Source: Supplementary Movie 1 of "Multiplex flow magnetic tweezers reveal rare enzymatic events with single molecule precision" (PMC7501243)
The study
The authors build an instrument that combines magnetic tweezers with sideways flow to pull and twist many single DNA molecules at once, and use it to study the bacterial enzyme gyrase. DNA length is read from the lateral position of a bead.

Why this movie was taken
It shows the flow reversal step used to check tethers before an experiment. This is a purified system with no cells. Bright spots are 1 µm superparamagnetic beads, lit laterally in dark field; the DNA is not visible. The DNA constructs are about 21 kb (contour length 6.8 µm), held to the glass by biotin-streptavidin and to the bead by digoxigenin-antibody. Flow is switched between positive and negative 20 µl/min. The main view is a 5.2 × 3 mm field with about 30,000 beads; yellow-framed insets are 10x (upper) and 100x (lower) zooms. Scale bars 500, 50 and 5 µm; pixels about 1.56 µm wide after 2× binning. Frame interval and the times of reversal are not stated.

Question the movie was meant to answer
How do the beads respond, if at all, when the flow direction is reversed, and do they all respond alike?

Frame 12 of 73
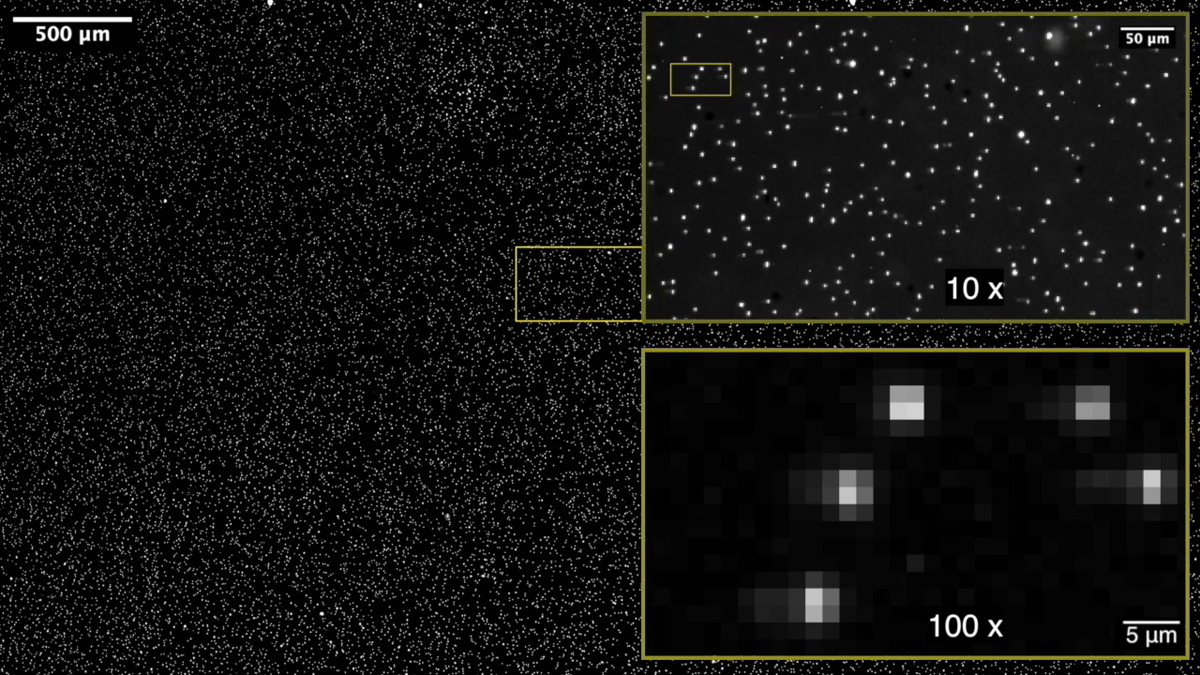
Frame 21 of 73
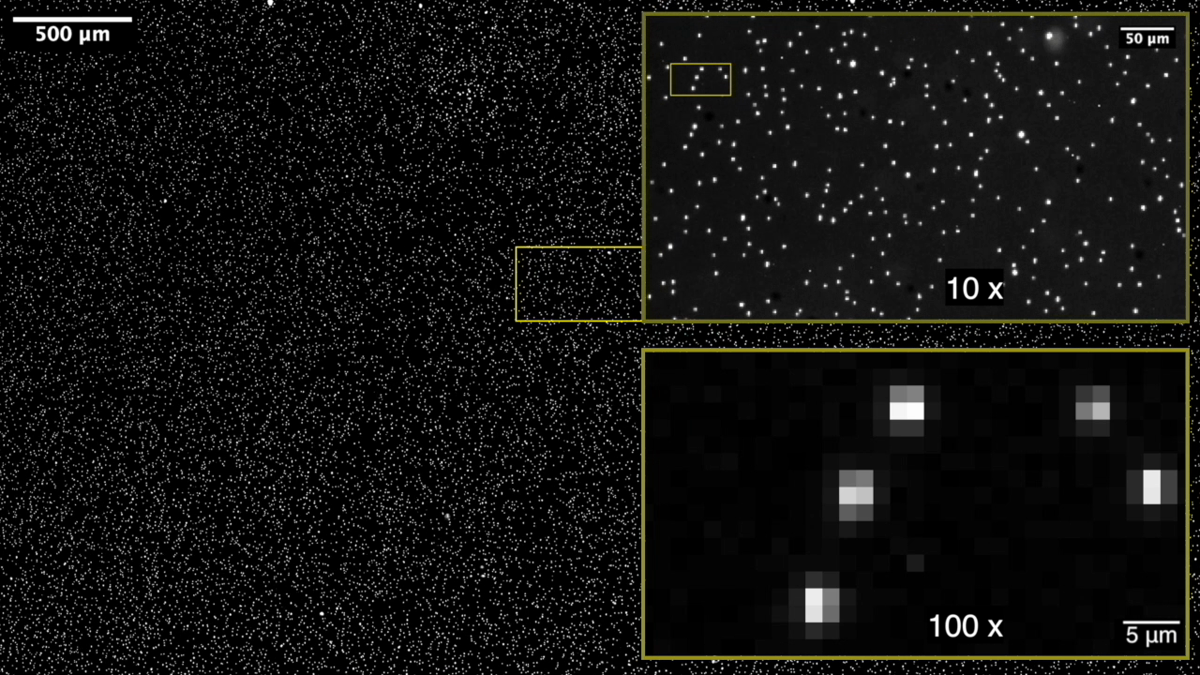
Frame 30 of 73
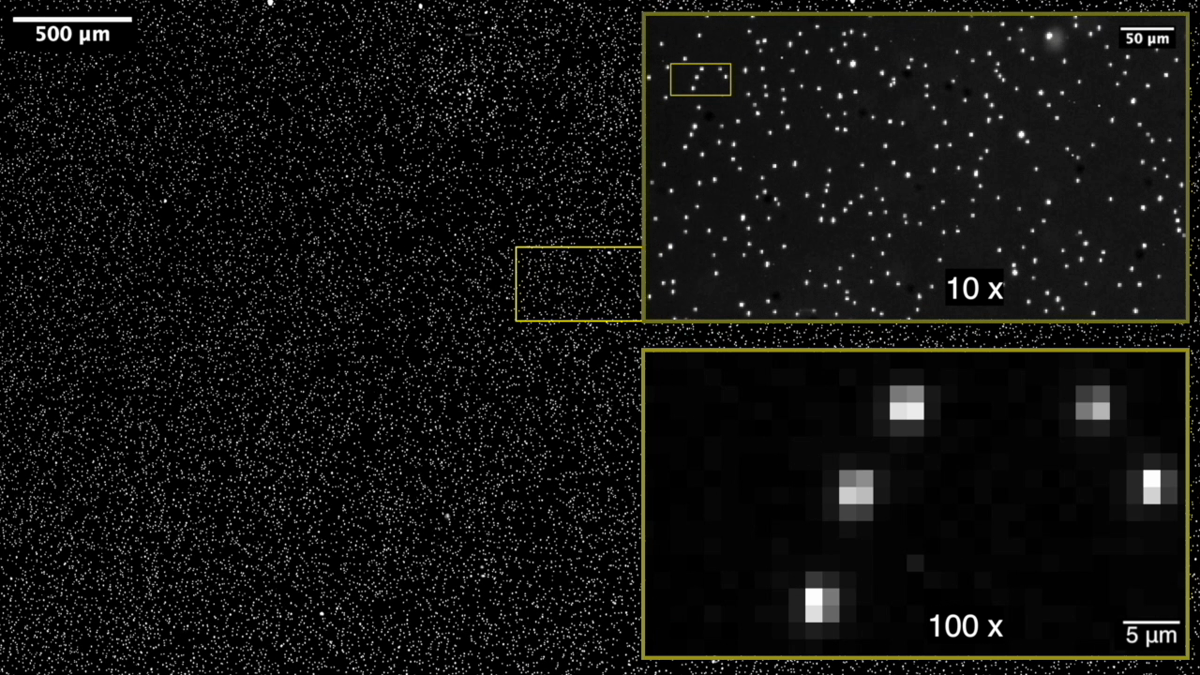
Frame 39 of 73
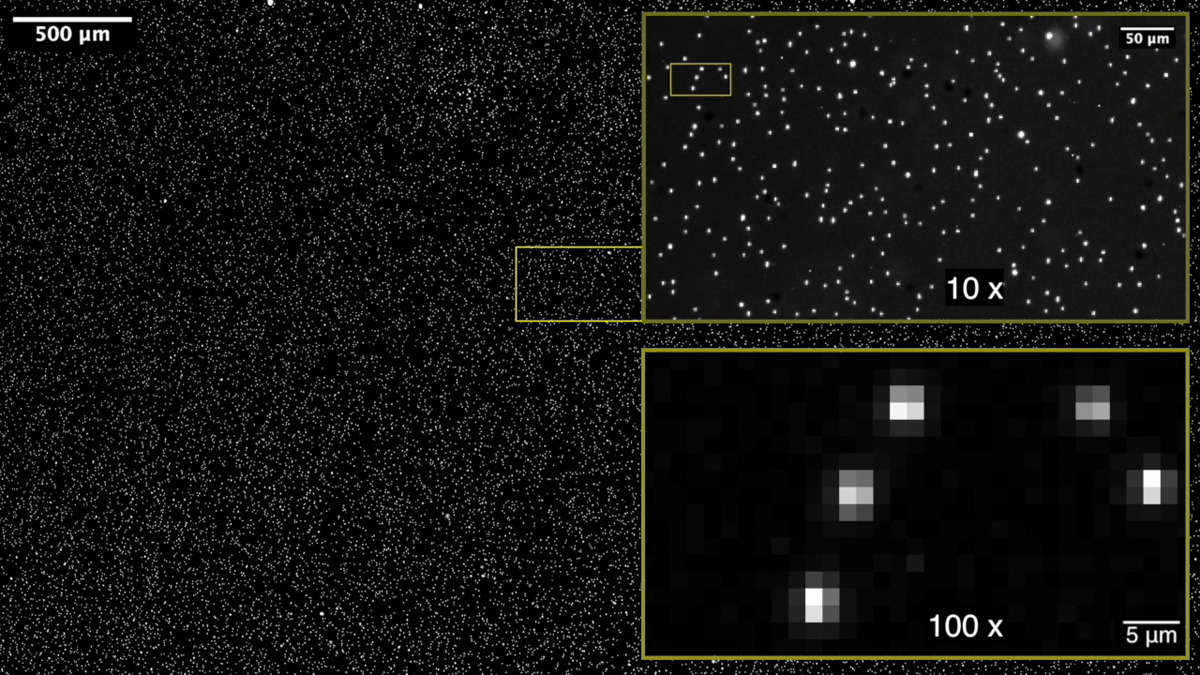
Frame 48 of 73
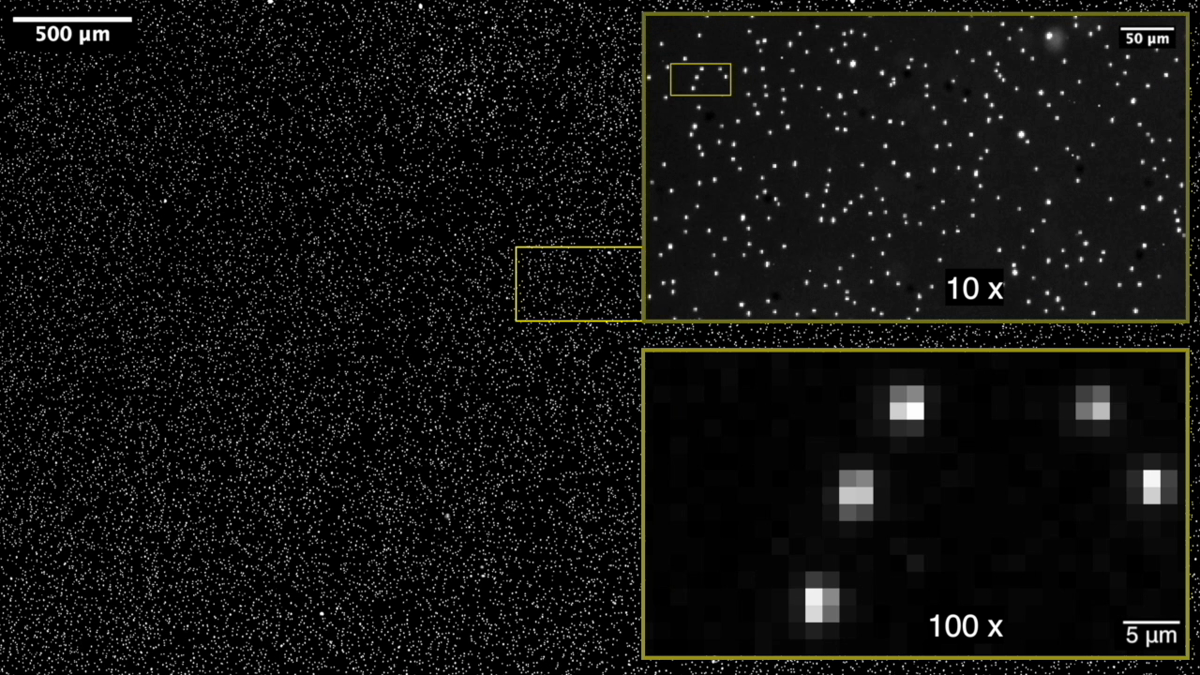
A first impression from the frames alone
Immobile beads release one at a time throughout the hold, so 'stuck' is a lifetime and not a class. Seen: about ten beads stay at their starting side at the first reversal, then jump downstream at scattered frames (at least four in 13-17, then 25-26, 29, 30, 34, 47, 49), mostly by the full ~13 µm swing. A full swing means a working tether was hidden behind a second, breakable contact. Releases thin out with time, which hints at mixed bond strengths and not one rate, but the numbers are small. Weak bead-glass contact is inferred.

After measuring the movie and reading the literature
Some stuck DNA-tethered beads come loose later
In one movie, about one in twenty working DNA-tethered beads was held at its old position when the flow reversed and came loose at its own later moment, so a single flow reversal can miscount which beads are free.

A tethered bead should swing about twice the DNA extension when flow is reversed. Most do: 184 beads in the 10x inset swing promptly, median 14 px, about 14 µm. The first reader noticed a few that jumped later. This is real. Kymographs show nine late jumps between frames 15 and 49, about 5% of the inset's proven tethers, and all nine beads had returned by frame 59. Six made the full swing; three made swings of 8, 10 and 12 px, the last in two steps, so those may be short or double tethers.

Across the main field a step detector found 470 downstream releases at frames 16-55, against 10 when run upstream and none before the reversal, and it recovered all nine inset events. About 8,040 prompt movers were found in the same pixels, giving 5-6% if both kinds are equally detectable. Releases do not cluster in space within a frame, and late beads have ordinary brightness. Mobile-bead extension is flat from frame 13, so a slow flow ramp is unlikely to drive the tail, though it may add to the first frames.

The cause is untested. No movie varies flow, lift or surface chemistry, and jitter before release was too noisy to show immobility. A short breakable contact fits because held beads barely shift; nonspecific adhesion, caught DNA and a stray specific bond remain possible. Mixed bond strengths are not established: a single exponential is clearly worse only when the earliest frames are included.

Some prompt movers fail to return at the second reversal: four are verified in the inset, with 234 candidates against 13 null in the field, not traced individually. Late releases are about six times fewer after the second reversal (47 against 291), unexplained. Only 1 of those 47 was also late at the first, no enrichment, but too few to exclude sticky beads.

'A lifetime and not a class' goes too far: 66 of 79 positions occupied at frame 13 were still occupied at 57.

The paper sorts beads by reversal, draws mobile and immobile as a binary, and repeats the check at the end; I found no release times in the parts read. An earlier protocol already treats bead sticking as routine, and distributed detachment rates are known for colloids. What remains is a count in one movie: one reversal can miss several per cent of working tethers.

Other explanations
1. Compression, duplicated frames or tracking error: rejected for the events as a group: 470 against 10, zero before reversal, 9 of 9 controls. Under 1%.

2. Flow still ramping: mobile extension is flat to about 0.06 px from frame 13 to 57, but is only moderately sensitive near full extension, so a ramp could contribute to the excess in frames 15-17. About 10% for that early part; does not explain the tail.

3. Knocks by debris or neighbours: no same-frame clustering; unseen single collisions not excluded. About 3%.

4. A second DNA tether breaking: unlikely for the 6 of 9 full-swing events, since the bead hardly moves before release; possible for the 12-px two-step and the 8- and 10-px swings (3 of 9).

5. DNA caught on glass, or a short specific bond (stray biotin-streptavidin or antibody contact): cannot be told from bead-glass adhesion here. About 15%.

6. Asymmetry between reversals (291 against 47): unexplained. Contact age, landing place or pump behaviour are all possible; the hold before the movie is unknown.

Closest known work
Nearest: PMC2913797 (opened), a flow-stretched bead assay on PEG glass: tap the stage to remove beads nonspecifically stuck to the surface, check tethers by changing flow direction, place a magnet above to prevent bead-surface interactions. Same phenomenon as practice; no release times or counts in the passages read. What is left as new is only a count and time course in one movie.

PMC4718715 (opened): colloids detach spontaneously from shallow wells; surface heterogeneity is offered as the reason for a distribution of detachment rates. Same kind of kinetics; sand columns, no DNA.

PMC3411724 (opened): none of the sticking terms matched. PMC4582843 (opened): attachment chemistry, nonspecific protein binding. PMC13398501 (opened): nonspecific binding of DNA, dye and protein. PMC5491521 (search result only): bacteria held by several reversible tethers. PMC7501243: source paper.

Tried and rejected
Sliding-median detector counted events repeatedly and used a wrong inset-to-main map; replaced in a check. A check failed on import; a check returned nothing. Jitter before release: fixed beads about 0.008 px in y, mobile 0.015-0.017 px, late beads overlap both; inconclusive. Brightness, field position and same-frame clustering did not mark late beads. Power-law or biexponential release not claimed: the advantage fades when early bins are dropped. The 234 right-displaced positions were not traced one by one, so the figure of about 2.7% is withdrawn as a measured rate of sticking.

